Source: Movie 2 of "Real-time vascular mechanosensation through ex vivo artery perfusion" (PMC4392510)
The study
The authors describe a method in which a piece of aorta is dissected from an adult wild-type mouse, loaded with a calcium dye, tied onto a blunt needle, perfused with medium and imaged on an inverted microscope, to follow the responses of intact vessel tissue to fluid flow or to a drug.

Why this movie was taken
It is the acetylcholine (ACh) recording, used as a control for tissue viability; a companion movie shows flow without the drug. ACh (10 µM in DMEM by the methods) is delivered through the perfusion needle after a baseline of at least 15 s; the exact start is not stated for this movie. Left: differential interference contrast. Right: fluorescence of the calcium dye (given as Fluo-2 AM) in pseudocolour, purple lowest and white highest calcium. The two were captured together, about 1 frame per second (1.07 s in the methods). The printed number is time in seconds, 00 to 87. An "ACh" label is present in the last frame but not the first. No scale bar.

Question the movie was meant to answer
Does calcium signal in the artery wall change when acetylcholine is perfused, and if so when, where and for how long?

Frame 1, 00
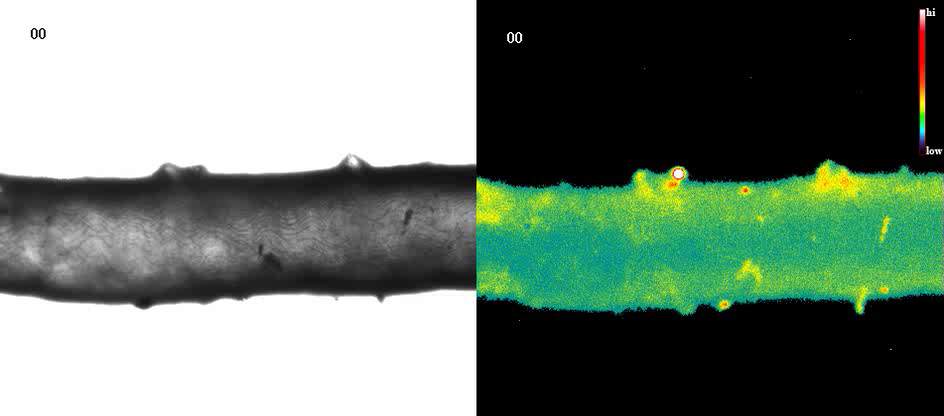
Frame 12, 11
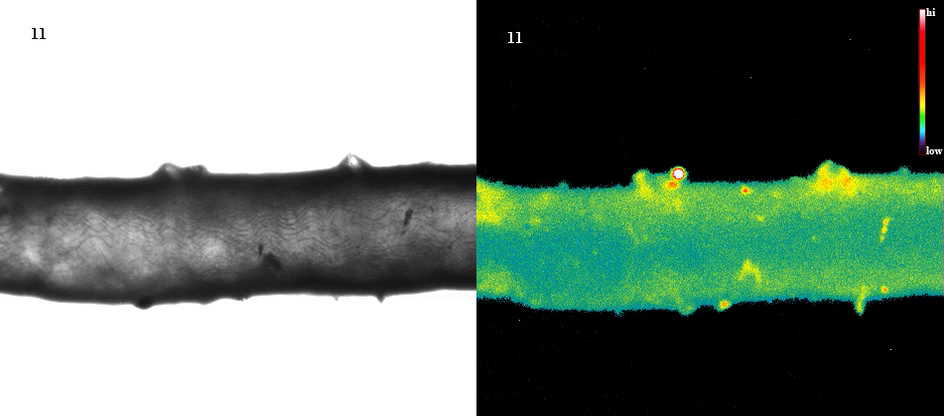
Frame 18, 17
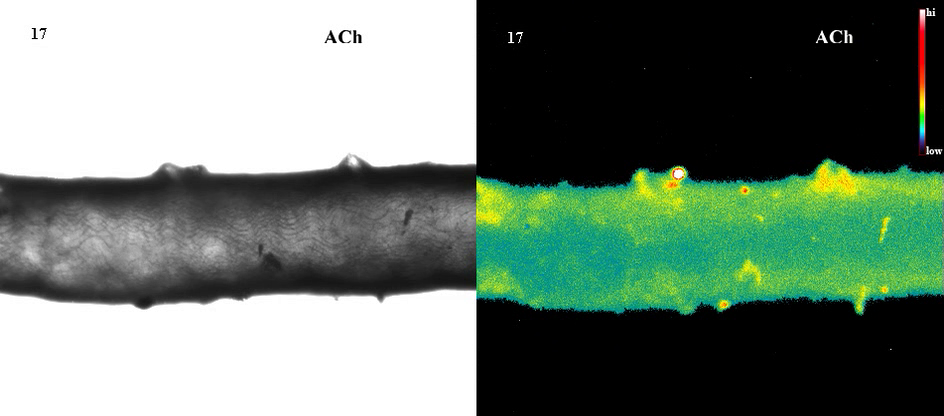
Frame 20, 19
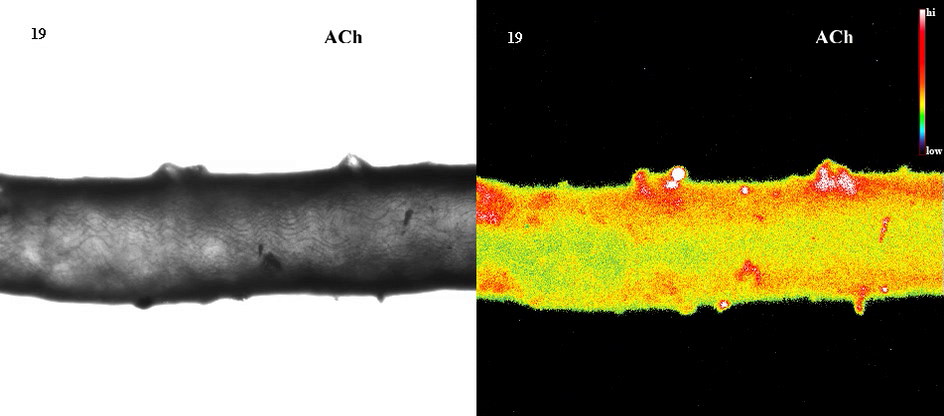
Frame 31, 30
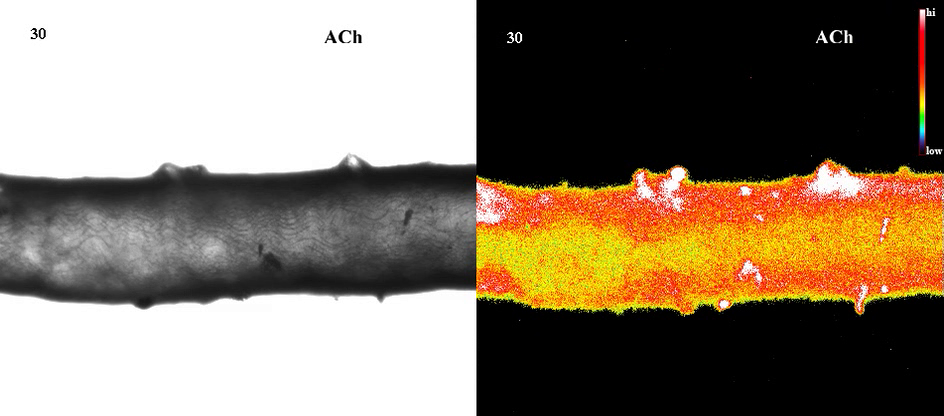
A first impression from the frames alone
Outer tags and wall inclusions rise in step with the wall. Frames: two objects that look dark in transmitted light (a V-shaped one and a thin rod) roughly match two spots of high calcium-dye signal. Like the outer tags, they are brighter than the wall at rest, are already raised at clock 19, and are near or at the top of the scale by clock 22. The whole segment rises almost together, with the resting pattern preserved. Knowledge: ACh delivered through the lumen reaches endothelium first, and the media and adventitia should delay its arrival at outer remnants. Inference: if these objects are adventitial debris or fibres, an equally early rise is unexpected. Possible causes are ACh reaching the bath, responsive cells in the remnants, endothelium inside cut side branches, wall light scattered into these spots, or a shared graded optical change. They could therefore serve as internal controls for whether the rise is biological.

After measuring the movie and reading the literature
The in-step rise cannot test the specks
Specks and tags brighten in step with the artery wall, but the frame with the largest jump is an earlier frame shown brighter, and the whole picture follows one brightness curve, so this movie cannot show that the specks responded to acetylcholine.

The first reader saw that debris and outer tags on a perfused mouse aorta brighten with the wall when acetylcholine is labelled, and asked whether tissue outside the lumen could respond so early. Decisive tests of cause (raw data, inert beads, vehicle switch, staining) cannot be run here, and what follows is limited by colours that clip.

The observation holds. A V-shaped object, a rod and two tags start at frame 19 and reach plateau at frame 21, like the wall. All four of these four matchable objects lie within 0.013 of wall of the same resting colour at frames 19-21 and plateau; the six other spots, tags and bead are too bright or too small to judge well. The part of the lower tag beyond the wall edge, only 40 pixels, rises the same way.

The match is not special to these objects. Over unsaturated wall each later picture is close to one curve applied to the resting picture. The flow movie shows the test can find patchy change.

The strongest result is about frame 20, which holds the largest step. Its random grain is that of frame 18 in 200 of 200 wall patches, above every control pair. The match is inverted in green and luma but positive in red-difference, as expected if one grey image is coloured at two brightness levels. Inside the objects the shared grain is clear in two of four. Frame 20 is therefore no independent evidence of a rise. Fluorescence frames 37-53 also return as 68-84, while the transmitted-light side does not repeat. In the flow movie peak frame 19 shares grain with pre-rise frame 17, and 18 and 20 are the same image.

Frames 19 and 21 onward differ: their grain matches no resting frame, so they may be real exposures. A shared remapping is inferred for them, not shown. Relative noise does not improve after the rise, but is also a little worse than rescaling predicts. Read through the printed colour bar, the change is not a pure gain, and an inert object over a rising wall would look similar at frames 19-20, though V and rod exceed that at plateau. A real wall-wide rise there is not excluded.

The paper reports the segment-average rise only, with no mention of inclusions, scaling or repeated frames. The nearest other work opened finds heterogeneous endothelial responses.

Verdict: the in-step rise is real in the displayed pixels, and one of its three rising frames is a redisplayed earlier frame. A shared brightness change, one of the reader's options, is the likeliest cause; responsive remnants are not supported. Why frames recur is unknown. Biological interest is low.

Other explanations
1. Real wall-wide calcium rise in frames 19 and 21 on, with inert objects carried by wall light under or scattered into them: about 22%. For: independent noise in those frames; widefield imaging of thick dye-loaded tissue; inert-over-wall prediction is close at frames 19-20 for V and rod; a sustained ACh rise is what the paper reports. Against: the off-wall lower tag (40 px) rises like wall; V and rod exceed the prediction at plateau; relative noise does not improve; it cannot account for frame 20.
2. Living cells in the remnants respond with wall timing and size (ACh reaching the bath, responsive cells, cut side branches): about 5%. For: the tissue was loaded by immersion and nicked, with an open end in the bath; off-wall tag rises. Against: wall, rim and tags would need the same curve.
3. Real lamp or camera step during recording: part of claim 2 for frames 19 and 21 on; cannot explain frame 20.
4. Focus or movement: under 2%. DIC shift 0.06 px or less.
5. Inverse-DIC or ratio artefact: about 5% for the objects' resting brightness only. For: index and DIC anticorrelate, r -0.78 raw and -0.47 at 8 px. Against: -0.15 at fine scale, 7-9 px offset, and DIC mean does not step at onset.
6. Compression copying noise: under 3%. Against: sign-flipped channels, independent neighbouring frames, 31-frame repeat in fluorescence only.

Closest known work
Nearest opened: PMC4392510, the source: same movie and the same whole-segment ACh rise. Not there: any object-by-object measurement, or the repeated and redisplayed frames.
PMC4836367 (opened at passages): ACh calcium imaging of about 200 endothelial cells in pressurised rat carotid. Same agonist and intact artery; responses are heterogeneous in time and the global mean represents them poorly. Extraluminal ACh, estimated about 1000-fold lower at the lumen. Qualitative contrast only.
PMC5345132 (opened at passages): pressurised carotid, dye loaded from the lumen, unlike the immersion loading here.
PMC5157078 (listing only): flow-evoked endothelial calcium through released ACh.
PMC3296306 (listing only): adventitial cells with a calcium-sensing receptor; not an ACh response.
Searches found no correction or comment on these movies. What is left as new is a data observation, not biology: reuse of fluorescence frames in both movies.

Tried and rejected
Lag of inclusions: none at 1 s sampling. Wave along the vessel: no left-right residual. Movement or focus. Inverse-DIC origin: fine-scale correlation only -0.15, with offset. Static mask: outline grows about 0.5 px, suggestive only. Baseline noise reused in frames 21-36 under shift or flip, or in any later frame at zero shift: none. Pure multiplicative gain: not supported if the colour bar is linear; my earlier statement that scatter is excluded because it adds rather than multiplies is withdrawn. Reused noise in rod and left tag: inconclusive. True fold change: not recoverable.

